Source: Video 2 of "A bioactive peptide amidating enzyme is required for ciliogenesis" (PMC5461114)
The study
The authors ask what the peptide-amidating enzyme PAM does in ciliated cells, using the green alga Chlamydomonas, planarian flatworms and mice. PAM has two catalytic domains, PHM and PAL. The planarian Schmidtea mediterranea has a bifunctional membrane PAM and also separate soluble PHM and PAL proteins. Its ventral epithelium carries motile cilia used for gliding.

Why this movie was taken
It is part of the motility tests on worms fed for about three weeks with bacteria making double-stranded RNA. Two panels are stacked. Top, labelled L4440: control, fed bacteria with the empty vector. Bottom, labelled PHM+PAM: fed a mixture of bacteria targeting the soluble phm gene and the bifunctional pam gene. Ventral cilia of live animals on coverslips were filmed by label-free DIC (differential interference contrast) microscopy; there is no fluorescent marker. Captured at 150 frames per second and played at one-tenth real speed. No clock or scale bar is evident; some frames in the file are repeats.

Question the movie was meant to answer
How do the ventral cilia move in control and double-RNAi animals, and do their beat frequency or waveform differ?

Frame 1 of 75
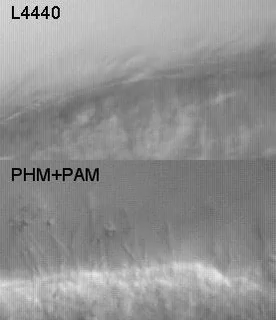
These are multiciliated epithelial cells of the planarian's ventral surface, seen in profile with tissue below and water above. Each such cell normally carries many motile cilia, whose dynein motors slide axonemal microtubules to bend them. Neighbouring cilia beat slightly out of phase, forming metachronal waves that push against secreted mucus so that the worm glides. At the 20 or so beats per second reported for healthy planarians, 150 frames per second would give about seven frames per cycle. PHM and PAL act in sequence to amidate peptides. Targeting soluble phm and bifunctional pam together should lower PHM activity from both sources, testing whether cilia need it to form or beat.

The control epithelium bears a layer of overlapping cilia lying obliquely along its margin, gathered midway into a curved, raised tuft, as expected if neighbours share a stroke phase. The double-RNAi epithelium instead shows a few thin, nearly straight projections standing apart, with bare-looking stretches between them. This suggests fewer cilia or poorer alignment, though focal plane and body region could contribute, and faint contrast hides short cilia. The small clumps near some tips may be mucus. One frame cannot show whether either set is beating, so frequency and waveform remain open.

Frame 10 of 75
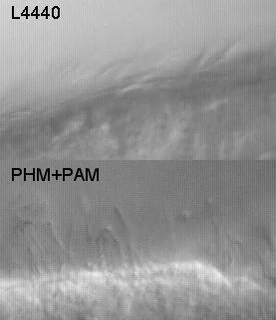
The control cilia are beating, and their strokes are coordinated. Raised tufts form along the margin, flatten and reappear further along, and successive crests seem to advance against the way the ciliary tips lean. This fits a metachronal wave, probably with neighbours coupled through the fluid so that each bends slightly after the next. The underlying tissue slides the same way but far more slowly, so body movement does not explain the crests.

The double-RNAi cilia also move, so depleting PHM and PAM has not paralysed them all. Mid-margin cilia swing and gather into a parallel group, and one long cilium ends up curved. The largest clump of tips stays put, perhaps held by mucus, but a small clump beside it fades and another comes into view further along, so some clumped tips are carried by moving cilia. No travelling crest is evident here. Some of the stretches I called bare now show cilia, so stroke phase and visibility explain part of that sparseness. The interval holds only five distinct captures, too few to count either beat frequency.

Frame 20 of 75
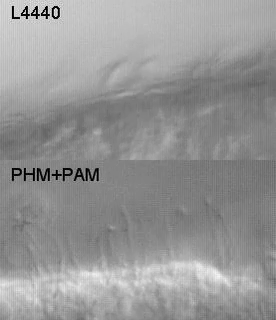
The control cilia run through a large part of their coordinated stroke. Mid-margin cilia first lie almost flat while a tuft stands upstream of their tips' lean, then rise together and end as a hooked tuft with a second group behind it. Once raised, this crest moves steadily against the lean. The tissue beneath slides the same way at only about a tenth of the speed, strengthening the metachronal reading. If the lean marks the power stroke, the wave is antiplectic, which in other ciliates and epithelia helps spread beating cilia apart as they push fluid, and the slide against the lean is the way such a stroke would drive the body. The hook resembles the opening tuft, suggesting a recurring phase, but the number of cycles between is uncertain.

The double-RNAi cilia keep moving. A mid-margin cilium goes from leaning to nearly upright with a bent tip, and a long cilium further along comes into view. The largest tip clump again hardly moves, but smaller ones do: one vanishes further along while another appears beside it, and then the first returns. Changes remain local, with no shared crest, so weak coupling, perhaps from sparse or misaligned cilia, is plausible. Slower beating is not yet shown.

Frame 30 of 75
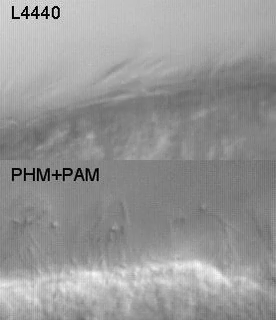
The control cilia pass through another stroke. The hooked mid-margin tuft softens and sinks until its cilia lie almost along the surface, while a raised group stands further along in the direction of wave travel. The mid-margin cilia then lift again as a straight, inclined bundle, with more cilia ranked behind. Lowering and lifting in turn fits one travelling wave leaving and the next arriving. The bundle is straighter than the hook, so this is probably not exactly the same phase, and repeated frames still make the period unsafe.

The double-RNAi cilia bend without lying down. A long mid-margin cilium develops a gentle S-shape, then straightens, while its tip stays in nearly the same place; another further along goes from straight to bowed. Shape changes thus seem smaller here than the control's sweep, pointing to an altered waveform. Weak dynein-driven bending, drag from tip-bound material or a changed view could explain it. Still no shared crest crosses this epithelium.

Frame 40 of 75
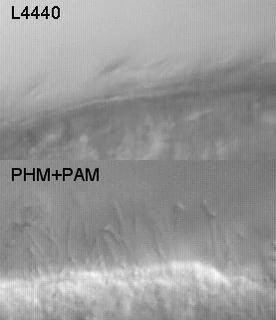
The control cilia complete what looks like one whole beat cycle. The mid-margin tuft spreads and sinks until its cilia lie along the surface, then a new inclined tuft rises and ends almost where the first stood. The close match, with a flat phase between, suggests neighbouring cilia repeat a stable rhythm. Once repeats are removed, this cycle takes four distinct captures. If those were consecutive at 150 per second, a crest passes every 27 milliseconds, about 37 per second, which is faster than the 20 or so usually reported. Skipped captures would lower that figure, so the absolute rate is unsafe.

The double-RNAi cilia do not return to their starting shapes over the same interval. A short mid-margin cilium becomes hooked beside a long one that stays nearly upright, while another further along goes from bowed to steep with a bent tip. The field at the end looks more like the one seven captures earlier, with an extra leaning cilium again beside the long shaft. This gives the first hint of a rhythm slower than the control's, perhaps from weaker dynein-driven bending or tip load. More thin cilia now stand out, further weakening my early impression of bare stretches.

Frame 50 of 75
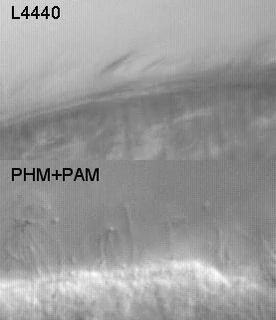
The control cilia repeat their cycle. The mid-margin tuft spreads and sinks, cilia on its downstream side in the direction of wave travel then lie almost flat, and a new inclined tuft rises and moves against the lean to nearly its former position. A second similar return after four distinct captures supports a stable rhythm of about 37 crests per second if captures are consecutive, or half that if every second one was kept.

Over this control cycle, the double-RNAi cilia do not recover their starting shapes. The hooked mid-margin cilium straightens beside a long neighbour, which tilts, then becomes steeper and slightly bowed. Further along, a bent tip straightens but hardly travels, and several shafts fade, probably swinging out of focus. The small tip clumps now reveal a rhythm: one further along is bright early in this interval, as it was about seven and fourteen captures before, then disappears, while another beside the largest clump appears as this one goes. This strengthens the case for slower, small-amplitude beating with no shared crest, perhaps from altered dynein control or tip drag. The largest tip clump remains nearly still. The movie cannot distinguish defective axonemes from disturbed neuropeptide signalling or mucus.

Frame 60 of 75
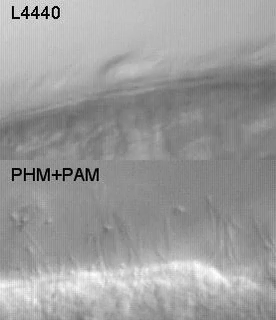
The control cilia keep their coupled rhythm. The mid-margin tuft spreads and sinks as it advances against the lean, then flattens while a new group rises behind it and reaches nearly the old position. This third similar return supports a stable period, although the new tuft is hooked where the last was straight, so ten file frames is probably not exactly one cycle.

The double-RNAi cilia bend noticeably but follow no such wave. The mid-margin hook opens, and a straight shaft then leans beside it. Further along, long cilia come into view and tilt as a parallel set. Several groups end with tips leaning the same way, so some shared polarity or stroke direction probably survives. The tip-clumped mid-margin group also shifts and straightens, so it is restrained rather than immobile. The small clump further along comes back for the fourth time, again about seven captures after its last appearance. These cilia therefore beat rhythmically, but take roughly seven captures per cycle where the control takes about four. A slow, altered stroke fits, and the cause remains unresolved.

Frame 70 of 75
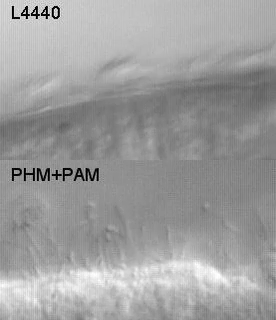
The control cilia complete another wave and slightly overrun it. The hooked mid-margin tuft straightens and sinks as it advances against the lean. A new hook then rises behind it and straightens on reaching almost the old position, while another raised group stands ahead. Because this crest has already passed its hooked phase, crests pass a fixed place at slightly under four captures. The epithelium is itself sliding with the wave, however, so each cilium's own cycle is a little longer, about 4.4 captures. The hook giving way to a straighter bundle suggests that cilia bend sharply as they rise, then unbend.

The double-RNAi cilia show no such lift and collapse. A long mid-margin shaft goes from straight and leaning to bowed, its tip barely shifting, and stays bowed while the control crest is replaced. A shorter neighbour hooks near its clumped tip, so tip load may limit its stroke. Long cilia further along fade, probably leaving focus, and the small clump among them goes out of view again, on its seven-capture rhythm. Slower, smaller bending remains the best reading: per cycle these cilia take about 1.6 times as long as the control's.

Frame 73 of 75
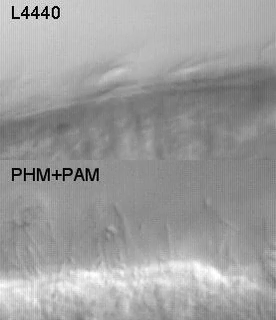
The control cilia show their travelling rhythm as a sequence of stroke phases. The tuft ahead of the mid-margin group has flattened, the mid-margin tuft is sinking and spreading against the lean, and the next group behind now stands closer. This fits neighbours lowering one after another, rather than all collapsing together. Only one capture separates these views, nearly a quarter of a control beat, or about 7 milliseconds if captures are consecutive.

The double-RNAi cilia change little in shape over the same step, about a seventh of their own cycle. The long mid-margin shaft stays bowed with its tip almost fixed, and its hooked, clump-tipped neighbour holds its pose. Further along, a strongly bent shaft, perhaps two overlapping cilia, becomes clearer near a tip clump, possibly by moving into focus. One step alone says little about rate, but it fits the slower, smaller bending without a shared wave seen so far. Axonemal defects, disturbed peptide signalling and tip load all remain possible.

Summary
Planarian ventral cells use dynein-driven cilia that work as a team: each cilium beats slightly out of phase with its neighbours, and the resulting metachronal waves normally propel the worm over mucus. The 75 file frames hold only 30 distinct captures, 0.2 s of real time if these were consecutive at 150 per second.

The control cilia rose as tufts, sank and were replaced, with crests travelling against the tips' lean. Similar tufts returned about every ten file frames, which is four distinct captures, at frames 30, 40, 50, 60 and 70. They were hooked at frames 20 and 60 and straighter at 40.

The PHM+PAM double-RNAi epithelium still had long cilia, and they moved. Mid-margin shafts leaned, stood up, hooked (frame 40), straightened (frame 60) and bowed (frame 73), but never visibly swept flat or formed a travelling crest. Several kept a common lean, so some polarity probably survives. Their beat was rhythmic but slower: small tip clumps came and went about every seven captures. Reduced amidation may impair beating through the axoneme, peptide signalling or mucus.

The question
The movie answers this for these two fields. The waveform differs: control cilia make large, coordinated strokes (frames 20, 40, 60 and 73), whereas double-RNAi cilia make smaller, local bends without a shared wave (same frames).

The frequency also differs. Control crests pass a fixed place every four captures. Because the epithelium slides with the wave, each control cilium cycles in about 4.4. Double-RNAi cilia take about seven, so they beat at roughly 0.6 times the control rate. One tip clump shows this directly, appearing around frames 8, 23, 43 and 60 and vanishing between. In beats per second this is about 34 against 21 if captures are consecutive, or half of each if every second capture was kept. The first pair is fast for planarians, so I trust the ratio more than the absolute values. With about four double-RNAi cycles and one field per condition, neither is precise. The movie does not show the cause, though dyskinetic cilia with aberrant axonemes are reported after this double knockdown (PMC6529398).

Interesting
Several double-RNAi cilia carry clumps at their tips (frames 1, 40 and 73). The largest stays nearly still, but small ones appear and disappear with the beat, so they ride on moving tips or are tips bending into view. They could be sticky mucus, shed material, swollen tips or curled ends. Their rhythm is clear, but their nature is not. Scanning electron microscopy, lectin staining and gentle washing before filming could distinguish these.

Control tissue slides against the tips' lean throughout the movie, by about a tenth of the crest spacing per beat, while the double-RNAi tissue stays almost fixed. Cilia may be propelling the control worm, although muscle contraction or mounting could explain it. The slide is clear; my confidence in its cause is low to moderate. Tracking tissue and fluid-borne beads in immobilised and free worms would test this.

Double-RNAi cilia lack a shared wave yet partly keep a common lean, and two tip clumps lying close together are seen at different times in the beat (frames 23 and 33). Polarity may survive while slow, small strokes fail to couple neighbours through the fluid. This is tentative. Basal-foot orientation by electron microscopy, and raising viscosity in controls to slow beating, would separate lost polarity from weak coupling.

